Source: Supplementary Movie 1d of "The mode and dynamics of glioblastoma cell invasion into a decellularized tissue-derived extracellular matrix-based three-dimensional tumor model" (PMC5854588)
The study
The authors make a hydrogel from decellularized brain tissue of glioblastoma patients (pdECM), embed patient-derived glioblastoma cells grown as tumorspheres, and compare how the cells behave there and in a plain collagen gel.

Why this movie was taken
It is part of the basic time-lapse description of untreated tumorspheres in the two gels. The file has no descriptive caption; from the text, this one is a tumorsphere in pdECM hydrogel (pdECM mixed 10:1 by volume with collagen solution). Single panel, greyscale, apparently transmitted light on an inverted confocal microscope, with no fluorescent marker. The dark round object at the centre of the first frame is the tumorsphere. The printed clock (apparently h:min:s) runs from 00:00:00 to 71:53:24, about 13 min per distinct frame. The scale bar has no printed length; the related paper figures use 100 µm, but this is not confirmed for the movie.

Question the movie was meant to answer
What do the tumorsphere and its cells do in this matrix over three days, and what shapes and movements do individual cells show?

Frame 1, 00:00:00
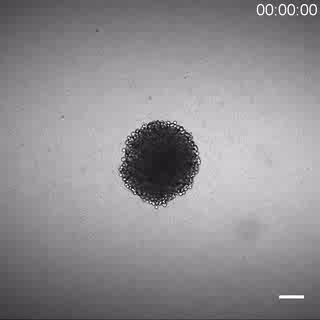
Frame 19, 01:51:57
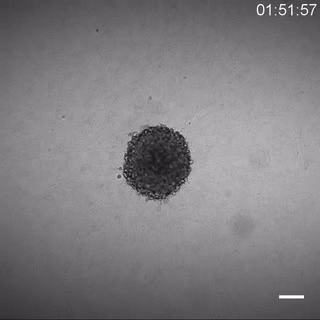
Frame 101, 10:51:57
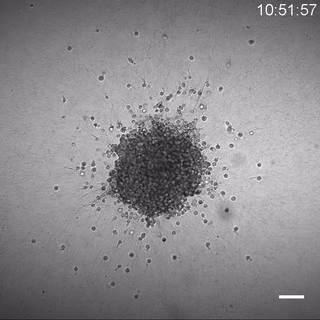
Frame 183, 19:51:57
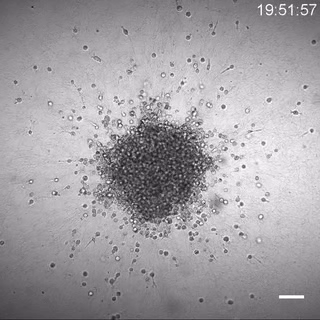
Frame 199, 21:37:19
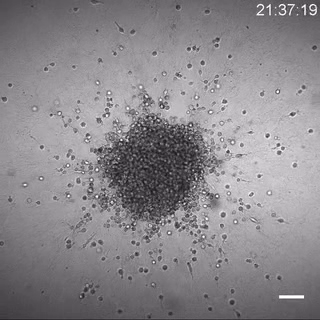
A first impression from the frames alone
A gel-borne body is drawn to the rim, sharpens, and then appears to stay lodged in the tumorsphere. Seen: a broad blurred body about 4–5 bar lengths from the sphere centre approaches quickly over the first 10–20 h, then much more slowly. It becomes smaller and darker as it comes, so it is probably also moving toward the imaged plane. A compact dark patch lies at the rim by about 41–49 h and a similar patch is still recognisable near the lower-right margin at 61:34–71:53, although my earlier note called the mass indistinct. If it is the same body, the sphere has reeled in and partly enclosed a passive object, and its path records decelerating three-dimensional matrix traction. The slowing could mean matrix stiffening, compaction of intervening gel, or weaker pulling. Identity across 50–56 h is uncertain.

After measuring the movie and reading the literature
Tumour ball reels in gel and a speck
In one movie, a ball of brain tumour cells draws in the gel around it from all sides during the first hours, and a dark speck caught in that gel travels about a quarter of a millimetre to the edge of the ball, where it probably stays.

Not tested: the cause of the pull, its repeat in another sphere, and depth. Everything below concerns one body and one sphere.

The first reader's observation holds up. A blurred body starts 113 px (4.7 bars) from the sphere centre and reaches the rim, 53 px, by 44 h. With the bar at 100 um, as Fig 3A implies, that is about 250 um. It moves 15-18 um/h in the first four hours and about 2 um/h at 20-30 h. The slowing is not a clean curve: the body backs off about 4 px near 26-32 h and is somewhat faster again at 30-44 h. Sphere growth closes only about 16 of the 76 px gap.

In the first hours the gel itself carries it. The faint texture around the sphere moves inward in 8 of 8 sectors in all four windows from frame 9 to 33, and in the body's own sector texture and body cover the same distance, 11.2 and 11.1 px summed over seven windows. The method recovers imposed shifts and finds few matches in a distant-frame null. The early flow is centred near the sphere and weakens with distance, which favours a pull at the sphere over uniform shrinkage. A second blurred body also comes in.

After about 7 h this support runs out. Only 3 or 4 of 8 sectors are inward at frames 81 and 97, and texture beside the body even reads outward there while the body still approaches. Crawling cells spoil the measurement, so the later approach may be gel flow, direct pulling by cells, or both.

Two further parts of the interpretation are limited. Sharpening cannot be separated from a focus shift, so three-dimensional traction is unproven. Lodging is likelier: only the 2 of 24 rim starting points next to the body lead to the late dark patch and back, and 25 of 25 jittered starts reach it. But the body has no contrast against the cells at frames 401-437, and a projection cannot prove enclosure. I give 80% to identity. Why it slows cannot be told.

Collagen movie 1a could not serve as a control.

The paper does not mention gel displacement; Figs 3, 4, 5, 7 and Supplementary Fig 2 do not plot it, though the body sits unlabelled in 3A. Spheroids, glioblastoma included, are known to pull collagen inward before invasion, with later slowing. What is left as new is the patient-derived brain matrix and one probable uptake of a large inclusion.

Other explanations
1. Stage drift: rejected. Opposite sides move oppositely, and 5 of 5 followed sharp dots stay within about 1 px from start to end. Because the gel around them moves, those dots are probably on glass or in the optics; in the optics they would not test drift, but opposite-sided motion still does. 2%.
2. Whole-gel shrinkage or magnification change (speed growing with distance): worse fit in the first 4 windows, not separable later. 10% as main cause.
3. Floating debris: body and gel texture in its sector travel the same distance. 3%. The dark edge body in collagen 1a, which comes and goes within 3 h, shows such drift.
4. Late approach (7-44 h) by direct pulling from cells or by rim growth rather than bulk gel flow: not excluded, about 40%.
5. Sharpening is a focus change, not movement in z: about 50:50. The second body also sharpens (7.0 -> 4.2 px, frames 29-71) although its earlier widths run the other way (3.6 -> 7.0).
6. Late patch is a different dense or dying cell mass: about 20%; opposed by the null in a check, left open by the contrast gap in a check.
7. Slowing from stiffening, compaction, weaker pulling or fluid equilibration: not separable.

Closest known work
Nearest: PMC4896628 (passages opened). CT26 spheroids in collagen pull collagen inward soon after seeding and before cells leave; contraction falls with distance and later slows, which the authors ascribe to probable strain stiffening. Differs: colon cells, plain collagen, speed peaks near 30 h, here fastest in the first hours.
PMC7192581 (passages opened): brightfield PIV around U87 and A172 glioblastoma spheroids in collagen, radially symmetric inward deformation. Same tumour type and method; differs in cell lines, collagen, 12 h videos.
PMC11069407 (passages opened): glioblastoma-model (GL261) spheroids contract collagen before migration, explained by surface tension, cell-ECM interaction and poroelasticity; beads accumulate at the surface. Differs: collagen, about 440 min, no large inclusion.
Search entries only, not opened: PMC7854660, PMC10585335, PMC12914736. Searches for an inclusion taken into a spheroid or traction in decellularized brain matrix gave no direct match.
Left as new: the patient-derived brain matrix, and the probable uptake of one large inclusion.

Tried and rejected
Collagen 1a as negative control: consecutive frames give alternating radial values of -5 to +5 px in the first 5 h, probably codec blocks and weak texture, and mostly near zero later with +0.8 to +0.9 at two time points; its sharp dots may not be in the gel. No collagen v pdECM contrast is claimed. The synthetic test in a check came out with the wrong sign (+1.4 for an inward 2 px warp) because it compared two unstable collagen frames; repeated on single frames in a check, it works. In main, sharp dots do not follow the gel (5 of 5), so they are not used as gel markers. The first body track jumps off after about 44 h; the bidirectional tracker replaced it. Advected rings averaged over all sectors lagged the body (105 -> 87 and 120 -> 101 px v 112 -> 86 by frame 73), and then turned outward by frame 89; in the body's own sector the lag is gone. The 90 px ring is contaminated by cells. Crops 1e, 1c, 1b, 2a show no consistent gel shift, including 1e and 2a in pdECM by the text, but their position and start time are unknown. Blur as a z measure was abandoned.

